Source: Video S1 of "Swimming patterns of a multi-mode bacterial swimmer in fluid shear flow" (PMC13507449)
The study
The authors film the soil bacterium Pseudomonas putida, which carries a tuft of flagella at one pole and can swim with the flagella pushing, pulling or wrapped around the cell body. Cells are in a 100 µm high microfluidic channel, with or without flow, and are followed with custom tracking software.

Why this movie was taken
It is an example of raw data beside the output of the image analysis. The cells are most likely the motile FliC S267C strain; flow rate and height above the channel floor are not stated for this clip. Left: raw two-colour fluorescence, with flagella in green (Alexa Fluor 488 maleimide) and cell body in red (membrane dye FM4-64). Right: the software output on white, apparently segmented red and green signals, with a text label for an assigned swimming mode; arrows, where drawn, give the velocity direction after flow subtraction. One fixed focal plane, 60x objective, 100 frames per second, clock in seconds from 0.00 to 0.57 s. Scale bar 5 µm.

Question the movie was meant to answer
Can cell body and flagella be detected and tracked in such recordings, and which swimming mode does the software assign?

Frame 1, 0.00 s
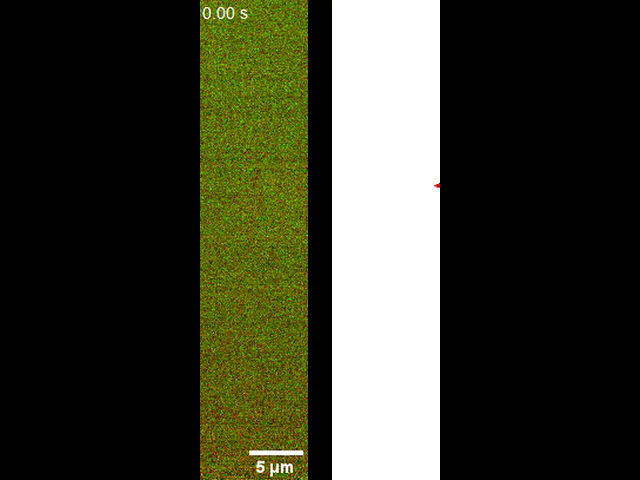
Pseudomonas putida swims with a tuft of helical flagella anchored at one cell pole, each turned by a rotary motor in the envelope that is powered by ion flow across the inner membrane. Work on this species shows that motor direction and filament shape set the mode: the bundle can push from behind, pull from the front, or wrap around the body and turn like a screw thread (PMC5711944). Switching between modes lets a cell reverse and reorient without turning its body around. If this is the FliC S267C strain, each flagellin carries an added cysteine that maleimide dye binds, so the filaments glow, while FM4-64 in the membrane outlines the body. Which end the tuft occupies relative to the swimming direction, with flow subtracted, should identify the mode.

One cell is probably already in view but far out of focus. A faint FM4-64 glow about 6 to 7 µm across, with weaker flagellin signal, rises above the background partway along the field. A blur that wide suits a cell lying above or below the focal plane. The software catches only a body-marker patch about 0.5 µm across within the same stretch, cut off at the field's edge. It detects no flagella and assigns no mode, so tuft position and swimming direction remain unknown.

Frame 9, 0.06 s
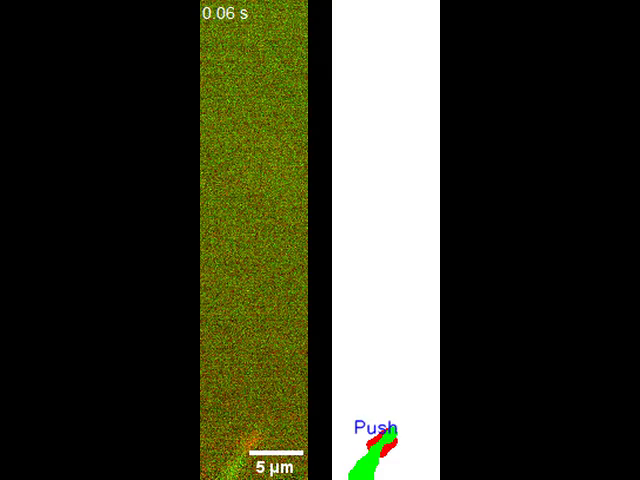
A cell enters body first with its flagellar tuft trailing, the arrangement expected of a pusher, in which the rotating polar bundle drives fluid backward and thrusts the body ahead. The FM4-64-stained body leads obliquely into the field, and flagellin label extends several micrometres behind it and out of view, which argues against a fully wrapped bundle. The software now assigns push. Flagellar signal also overlaps the body; this could be spectral bleed-through or dye on surface proteins.

The body advances at roughly 100 µm/s as it enters. That is faster than the mean of 25 to 32 µm/s reported for P. putida swimming (PMC5711944, PMC9765564), so flow probably carries the cell as well. No flow-subtracted velocity arrow is drawn here, so its own swimming direction cannot be checked that way.

The broad, out-of-focus FM4-64 glow seen at the start supports both points. It moves the same way at roughly 60 µm/s, as expected of a cell carried by flow outside the focal plane, and so gives a first estimate of the flow. The small body-marker patches that flicker along it are probably the few spots bright enough for the software to catch.

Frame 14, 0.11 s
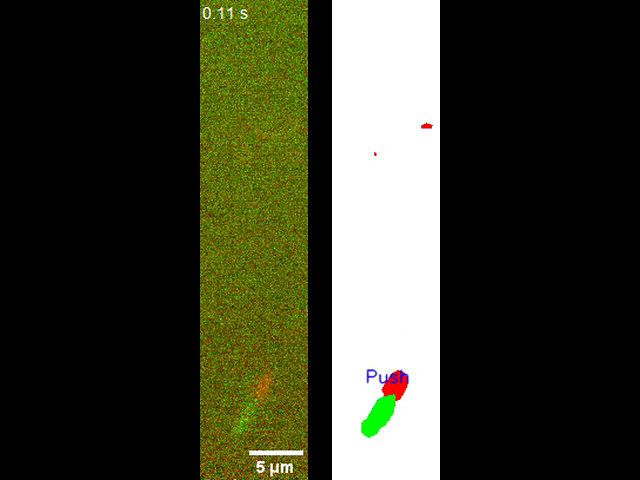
The cell keeps its flagellar tuft behind its body throughout, so there is no sign of a reversal or mode switch, and the software still assigns push. With the whole cell now in view, the FM4-64-stained body appears as a patch about 3 µm long, and the flagellin label extends roughly 4 µm from its rear pole as one compact bundle. Motor rotation and individual helical filaments are not resolved.

Flagellar signal has retreated from the body and now meets it only at the rear. The earlier overlap was therefore more likely unstable segmentation of dim signal than bleed-through or surface-bound dye, although partial unwrapping cannot be excluded.

The cell is actively swimming, because it moves sideways as well as downstream. Body and tuft both shift about 23 µm/s toward the side the body points to, which flow along the channel cannot supply, while advancing near 105 µm/s. Its path is therefore tilted roughly 20° from its body axis, which lies some 32° off the channel. If flow is near the 60 µm/s of the defocused neighbour, what remains is roughly 50 µm/s directed within about 10° of the cell's own axis, body foremost. That is what a pusher should do, though faster than the reported mean for this species. The estimate assumes similar flow at both heights.

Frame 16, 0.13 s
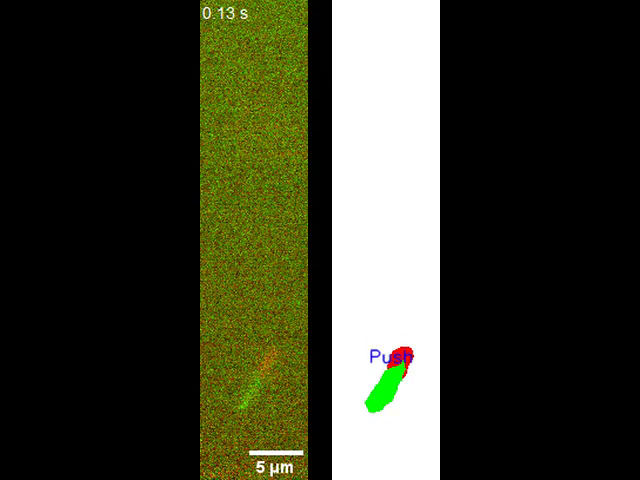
The cell keeps its extended tuft behind the body, so the pusher arrangement persists and the software still assigns push. In the software output the flagellar signal again reaches over the rear of the body, but body and bundle together still span about 7 µm. A tuft folding forward to wrap would shorten that span. The raw flagellin label also remains mostly behind the FM4-64-stained body, so the overlap is probably unstable segmentation of dim signal rather than wrapping.

The cell advances about 2.3 µm in 0.02 s, near 115 µm/s, in two roughly equal steps. Its path still lies some 20° off its axis, as expected if flow carries an obliquely pointing swimmer. Its orientation barely changes. Velocity gradients in shear flow normally rotate elongated cells, but 20 ms is probably too short to show this here. Bundle rotation, and thus active thrust, remains inferred rather than seen.

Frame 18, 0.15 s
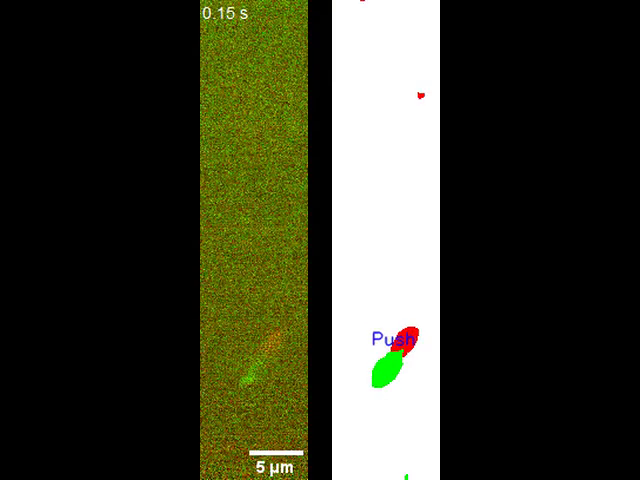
The cell keeps its polar tuft trailing, so the pusher arrangement holds and nothing suggests the motors have switched direction. The flagellin label lies behind the FM4-64-stained body, and the software still assigns push. The segmented tuft shortens from about 5.5 to 4.5 µm, mostly because its signal withdraws from over the body. Body and tuft together still span about 7 µm, which supports the earlier view that the overlap was unstable segmentation rather than wrapping.

The segmented tuft also broadens, and the raw flagellin label is brightest toward its free end. A helical bundle changing its turn or tilt, or loosening filaments, could look like this, but at this noise level so could random fluctuation.

The cell advances about 2 µm in two similar steps, near 100 µm/s, still some 20° off its axis. This steady oblique drift again fits transport by flow added to any bundle thrust, with no clear rotation of the cell yet.

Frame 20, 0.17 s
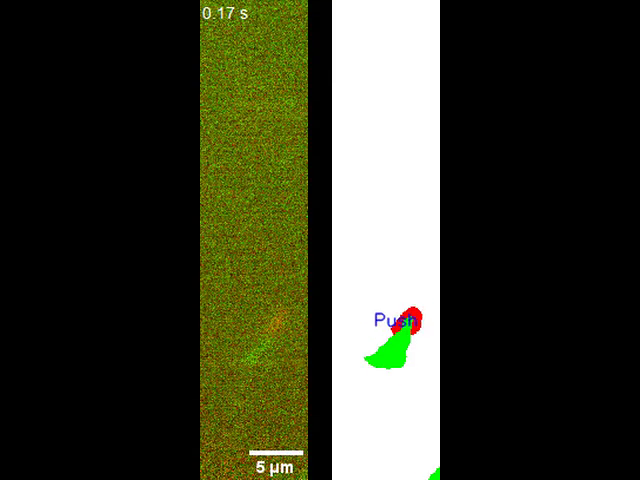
The cell keeps its tuft behind the body as it advances, so the pusher arrangement continues and the software still assigns push. The segmented tuft narrows at 0.16 s and then fans out to roughly 3 µm wide. The raw flagellin label, however, remains a thin oblique streak with no clearly separated filaments, so the fan is weak evidence for a bundle coming apart. This also weakens the earlier suggestion that the broadening might reflect a loosening tuft.

The flagellin streak changes tilt slightly between frames. A helical bundle wobbling as its motors turn and the body counter-rotates could do this, but at 10 ms per frame and with such dim label, this is only a guess. The flagellar signal again overlaps the body in the output, while the raw label is faint between body and tuft, so wrapping remains unsupported.

The body moves about 1.8 µm, near 90 µm/s, and still drifts near 20 µm/s toward the side it points to. The sideways drift shows that thrust continues on top of transport by flow.

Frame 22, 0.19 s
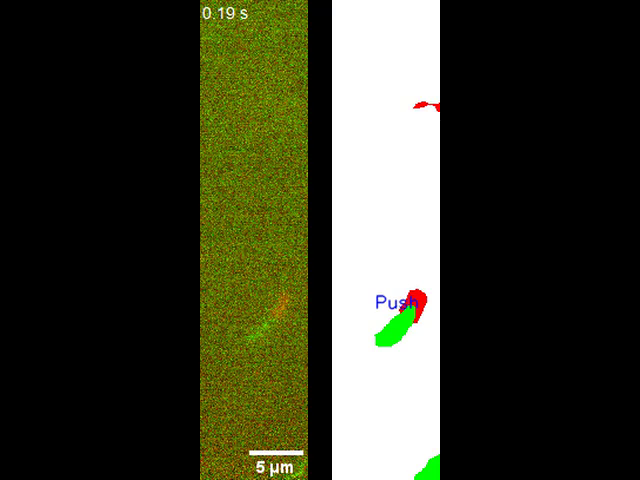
The cell continues as a pusher, with its tuft still behind the FM4-64-stained body and the software still assigning push. Body and tuft now tilt against each other. At 0.18 s the flagellin label broadens and swings steeper while the body swings flatter, and at 0.19 s both swing back, leaving the tuft a thin oblique streak and the body steep. Opposite swings of the two ends are what a turning bundle and a counter-rotating body joined by flexible hooks should produce, so this strengthens the earlier guess of motor-driven wobble. Sampled every 10 ms, it cannot give a rotation rate or show motor reversal.

The body advances about 1.6 µm, near 80 µm/s, a decline from about 105 µm/s that could reflect slower surrounding flow or reduced thrust. It still moves about 0.5 µm toward the side it points to, so thrust has not stopped.

A second cell is probably entering flagella first: flagellin signal at the upstream corner, already present at 0.17 s, grows in both following frames. Tuft-first entry would suit a puller, or any cell carried by flow. Its body is not visible, so its mode is undetermined.

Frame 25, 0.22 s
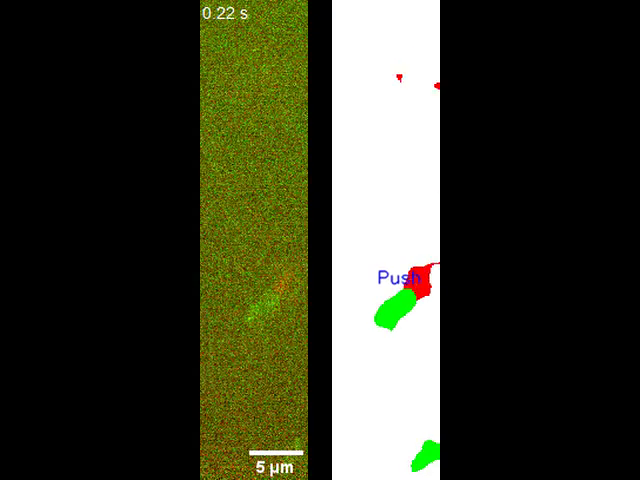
The leading cell probably loses its thrust here, although the software still assigns push. Until about 0.20 s it drifts near 22 µm/s toward the side it points to; then that drift stops within a frame or two. Its speed along the channel falls to about 55 µm/s over the same moment, giving a total advance of about 2.1 µm in 0.03 s. Slower flow or a change in height could reduce the downstream speed, but neither would stop the sideways motion while the body still points to that side. The defocused neighbour also keeps its pace near 57 µm/s, which argues against a drop in flow and is close to the speed the leading cell falls to. The simplest reading is that the motors have paused and flow alone now carries the cell.

The tuft still trails as one extended bundle, so thrust appears to fail before the filaments change arrangement. The body stays in focus well enough to track, and there is no sign of wrapping.

The second cell's tuft now clears the upstream edge without a body behind it and reaches the side border, so my flagella-first reading is weakened: its body may lie ahead, out of view. The border still cuts off the tuft, so its speed is uncertain.

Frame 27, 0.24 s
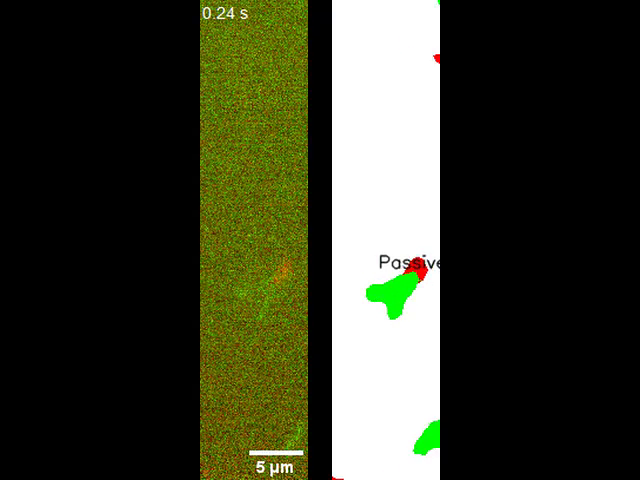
The leading cell's flagellar tuft comes apart, and the software changes its call from push to passive. The raw flagellin label broadens at 0.23 s and by 0.24 s resembles two faint strands diverging behind the body, matching the forked segmentation. The label's peak falls by about a third while its total hardly changes and its width about doubles, so the filaments have spread rather than faded. In other recordings of this species, longer motor stops led to gradual disassembly of the bundle (PMC5711944). Motors that change direction or lose synchrony could also splay a tuft; rotation is not resolved, so these cannot be separated.

The body's motion still fits lost thrust. It moves only about 1.2 µm in 0.02 s, near 60 µm/s, and makes no sideways progress, so its path lies roughly 40° off its axis. Because sideways progress had already stopped near 0.20 s, splaying follows the loss of thrust by some 30 ms and is more likely its consequence than its cause.

The second tuft averages roughly 75 µm/s now that it is better in view. Its body remains unseen.

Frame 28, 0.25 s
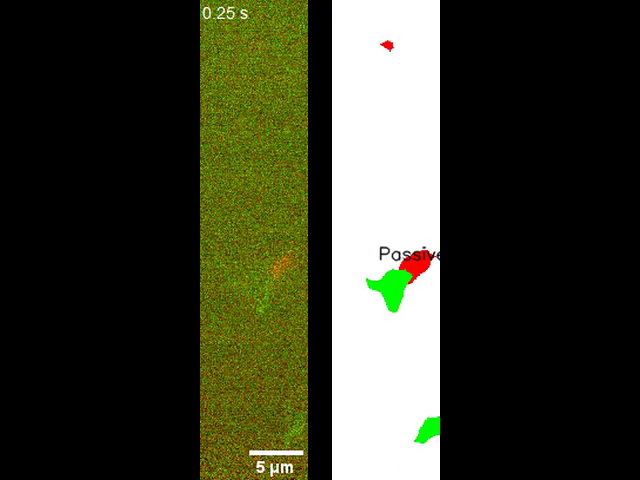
The leading cell still appears to be drifting without coordinated thrust. The software keeps its passive call, and the segmented flagellar tuft stays forked behind the body for a second frame. That persistence modestly supports a loosened tuft over a one-frame fluctuation, but in the raw label only the strand pointing back upstream is reasonably clear. The side strand is faint and its segmented prong has thinned, so part of the fork could be noise.

The body and the rear tip of the tuft advance together by about 0.5 to 0.6 µm in 0.01 s, roughly 50 to 65 µm/s. They move almost straight along the channel, while the body still points about 40° to one side. This is what flow alone would do to a cell whose motors have paused or fallen out of step, though one step is close to the segmentation error.

The FM4-64-stained body looks clearer and its full length is detected again, which weakens defocus as an explanation for the slowing. Flagellar signal retreats from the body, so wrapping has not begun.

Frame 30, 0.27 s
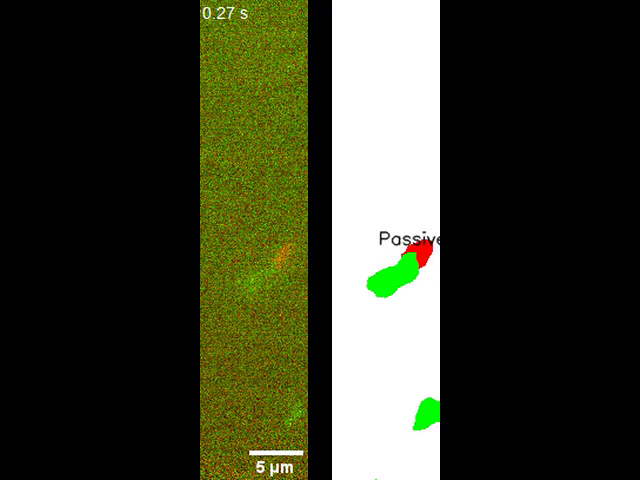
The leading cell's tuft appears to gather again, but without regained thrust. The fork fills in at 0.26 s and by 0.27 s is a single elongated lobe. The raw flagellin label agrees: the upstream-pointing strand is gone, and a broader, clearer streak now slants to the side where the weaker prong lay, so that prong was probably real. Filaments regrouping as their motors regain a common direction could do this, as could a loose tuft turning through the focal plane.

The body still advances only about 1 µm in 0.02 s, near 50 µm/s, mostly along the channel and well off its axis, and the software keeps its passive call. Flagellar signal overlaps the rear of the body again, but the tuft still extends behind it, so wrapping is unsupported.

The second tuft moves at a similar 60 µm/s. If both lie at similar heights, this is probably near the local flow speed, and the first cell's earlier excess reflected its own swimming.

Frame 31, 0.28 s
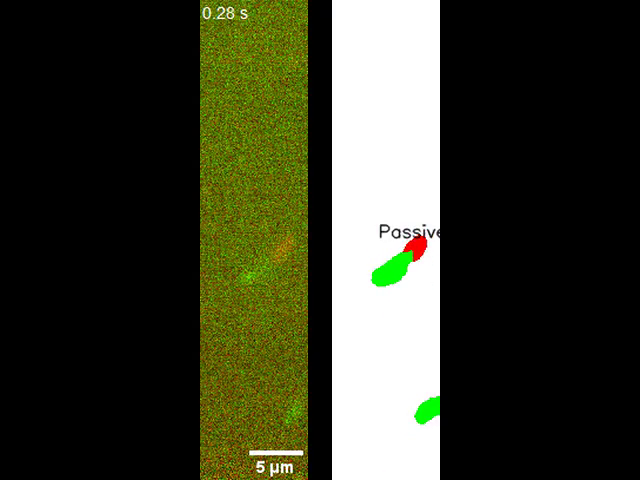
The leading cell still drifts without clear thrust, and its tuft stays gathered behind the body as a single flagellin-labelled lobe, with no fork returning. This second frame modestly supports regrouping, but a compact tuft need not be turning as a propelling bundle, and rotation is not resolved. The software keeps its passive call.

The FM4-64-stained body advances roughly 0.3 to 0.7 µm in 0.01 s, depending on whether the segmentation or the raw label is followed. It gains almost nothing toward the side it points to, where renewed pushing should carry it. Flow alone remains the simplest explanation, although one step is close to the measurement error.

The segmented cell shortens from nearly 8 to about 6.5 µm, but the raw labels still span about 6 µm. This is therefore probably unstable segmentation, not the tuft folding forward to wrap. The second tuft advances about 0.5 µm, in line with shared transport by flow, and its body is still unseen.

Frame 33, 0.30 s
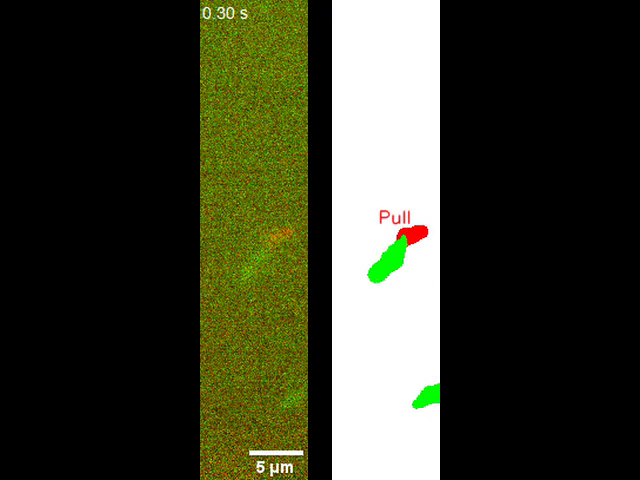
The leading cell bends sharply between body and tuft, and the software changes its call from passive to pull at 0.30 s, but the cell's motion does not yet show that pulling has begun. The body advances about 1.3 µm in 0.02 s, near 65 µm/s, about the same as the second tuft. A puller whose tuft points back upstream should instead lag behind the flow. The body shifts about 0.3 µm toward the side the tuft points to, but mostly in the one frame in which it also changes tilt, so this need not be translation.

The FM4-64-stained body swings some 20 to 30° flatter within 10 ms while the tuft becomes slightly steeper, leaving a kink at the flagellated pole. Shear would probably turn the cell more slowly and without a kink. The opposite swings resemble those at 0.18 to 0.19 s, while the cell was pushing. That suits a recurring wobble, with a rotating bundle flexing the hooks against a counter-rotating body, and would mean that the motors are turning again. Reversed torque is possible, but the kink alone does not show the direction. The flagellin label remains extended from the rear pole, with no wrapping.

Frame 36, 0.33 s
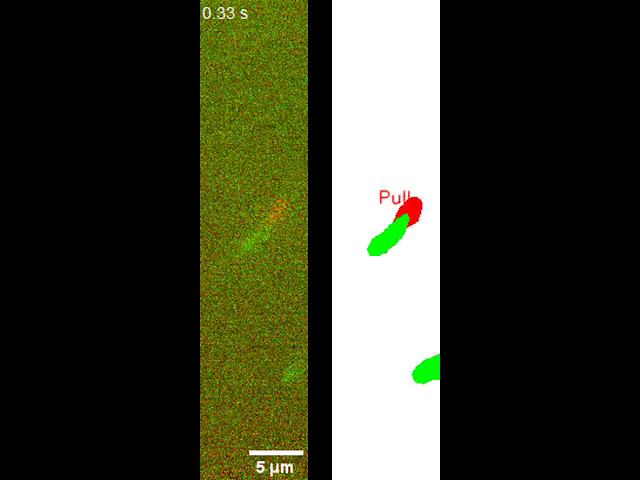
The leading cell straightens out again: within 10 ms its body swings back into line with the tuft, and it stays roughly aligned through 0.33 s. The kink at the flagellated pole therefore lasted a single frame. That fits a brief flexing of the hooks or a wobble of the body, and gives no support to a motor reversal.

The software keeps its pull call, but the motion gives it little independent support. The FM4-64-stained body advances about 2.2 µm in 0.03 s, near 73 µm/s, close to the second cell's tuft, so there is still no clear lag behind the flow. A puller here should also shift toward the side its tuft points to, yet the body moves that way by only about 0.2 µm, close to measurement error. Pulling may be weak or just starting, but passive drift is also possible.

The flagellin label remains a streak extended behind the body, with the whole cell spanning about 7 µm, so wrapping is still unsupported.

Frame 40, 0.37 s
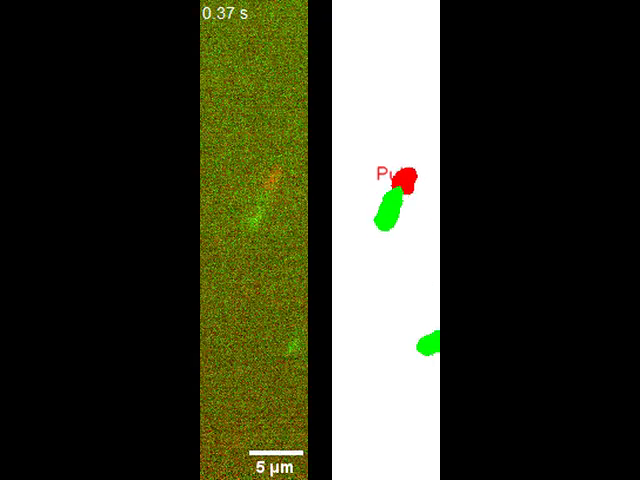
The leading cell turns toward the channel axis rather than clearly pulling itself along. The FM4-64-stained body shifts by about 0.5 µm toward the side its tuft points to, but the tuft shifts about 0.2 µm the opposite way, so the line joining them rotates from about 40° to 24° off the channel. The cell's middle moves sideways by no more than about 0.1 µm. While it was pushing, body and tuft moved sideways together, as thrust along an oblique axis requires. Slow rotation in sheared flow could explain the present turn if the cell is slightly tilted, as could off-axis thrust from its bundle.

The software keeps its pull call, but downstream motion does not support it either. The body averages near 75 µm/s, slowing over the interval, while the second tuft moves near 67 µm/s, so the lag expected of a puller pointing its tuft upstream is missing. A difference in height between the cells could hide it.

Body and tuft also tilt against each other. The body is flatter and the flagellin-labelled tuft steeper at 0.34 s, this reverses at 0.36 s, and they nearly realign by 0.37 s. The kink at 0.30 s is therefore probably part of a recurring wobble, as expected if the motors are turning the bundle against the body. Sampling is too coarse for a rotation rate, and wrapping remains unsupported.

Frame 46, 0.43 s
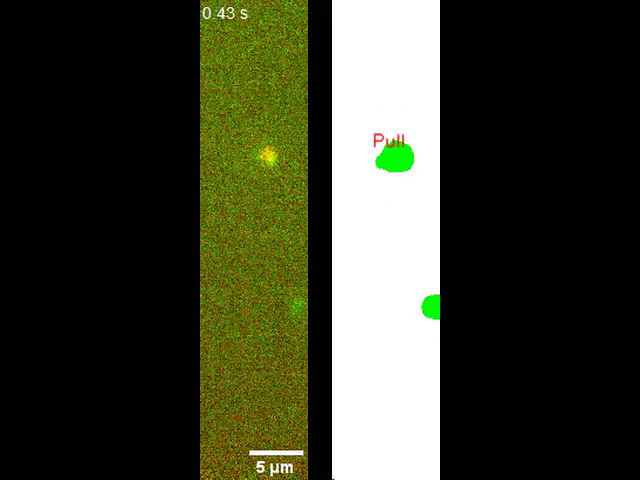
The leading cell collapses within about 20 ms into a compact spot, because its body stands up nearly end-on and its tuft comes to lie over it. Through 0.41 s the cell stays extended, tuft trailing, over roughly 6 to 7 µm, while its axis keeps turning to about 12° off the channel. By 0.43 s the FM4-64-stained body has changed from about 2.7 by 1.4 µm to a round 1.5 µm spot, and its peak roughly doubles while its total signal changes little. A rigid rod seen along its length would do this. The flagellin label draws forward onto the same spot and also brightens.

The tuft could lie in line with the upended body, or it could have folded forward around it. In this species wrapping follows pulling and begins with a sharp bend at the base of the bundle (PMC5711944), but no such bend is resolved here. Wrapping alone should leave the body its usual length, so tilt is needed either way. Shear above the channel floor could contribute, as could motor-driven swinging.

The software still calls pull, though the mode cannot be read in this orientation. Body and second tuft both advance near 50 to 60 µm/s until 0.41 s. The body then nearly stalls while the trailing tuft catches up, which reflects reorientation more than pulling.

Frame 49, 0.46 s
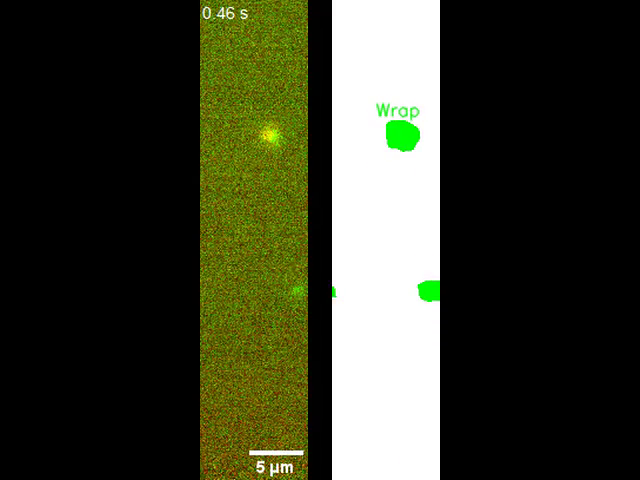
The leading cell keeps its flagellin label concentrated over its body, and the software changes its call from pull to wrap at 0.44 s. Wrapping, in which the tuft folds forward from its pole and coils around the body, is plausible because shear alone probably could not upend the cell so fast. If local flow is near 60 µm/s and the cell is at least 3 µm above the floor, shear would turn it by under about 25° in the 20 ms the collapse took. A bundle bending sharply at its base could swing the body faster, but this is a guess.

Wrapping is still not demonstrated. The FM4-64 spot stays round, about 1.5 µm across, so the body remains nearly end-on. A tuft in line with it and a tuft coiled around it would then look alike. In the study's companion clip, a cell called wrap shows an elongated body about 2.4 by 1.7 µm with a longer flagellin patch alongside; that shape is missing here. Flagellin signal sits about 0.2 µm to one side of the FM4-64 signal, most by 0.46 s, which could be an uneven wrap or a tuft behind a tilted body.

The cell resumes near 65 µm/s, so its stall was transient. The second tuft moves near 50 µm/s; active swimming or a height difference could explain the excess.

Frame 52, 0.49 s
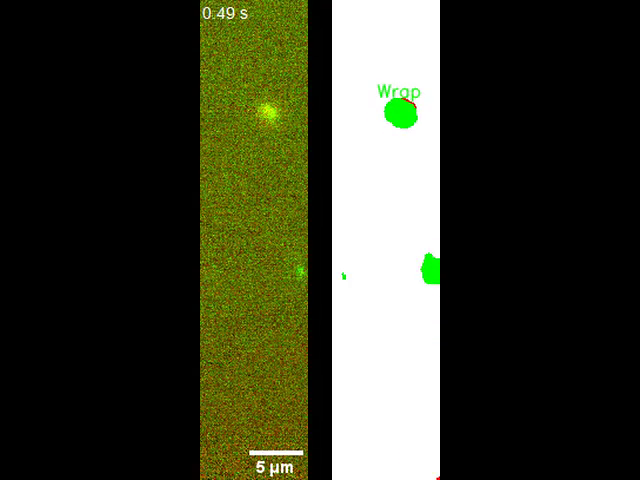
The leading cell holds its compact state, with flagellar filaments over or around its body, so the software's wrap call persists. The flagellin label still lies slightly to one side of the FM4-64-stained body at 0.47 s, then overlaps it almost completely at 0.48 and 0.49 s. Filaments settling more evenly around the body could do this, as could a tilted cell turning slightly so that its tuft lines up with the body; the shift of about 0.2 µm is too small to decide. Persistence since 0.43 s rules out a one-frame fluctuation, but not a cell that stays tipped up. Both labels remain round and under 2 µm across with no clear long axis or resolved coils, so wrapping combined with tilt is still a plausible but unproven reading.

The cell advances about 2.1 µm in 0.03 s, near 70 µm/s, with almost no sideways shift. The second cell's tuft moves near 60 µm/s, so most of this motion is probably flow. Active propulsion cannot be separated from a difference in height, and the second cell's body remains unseen.

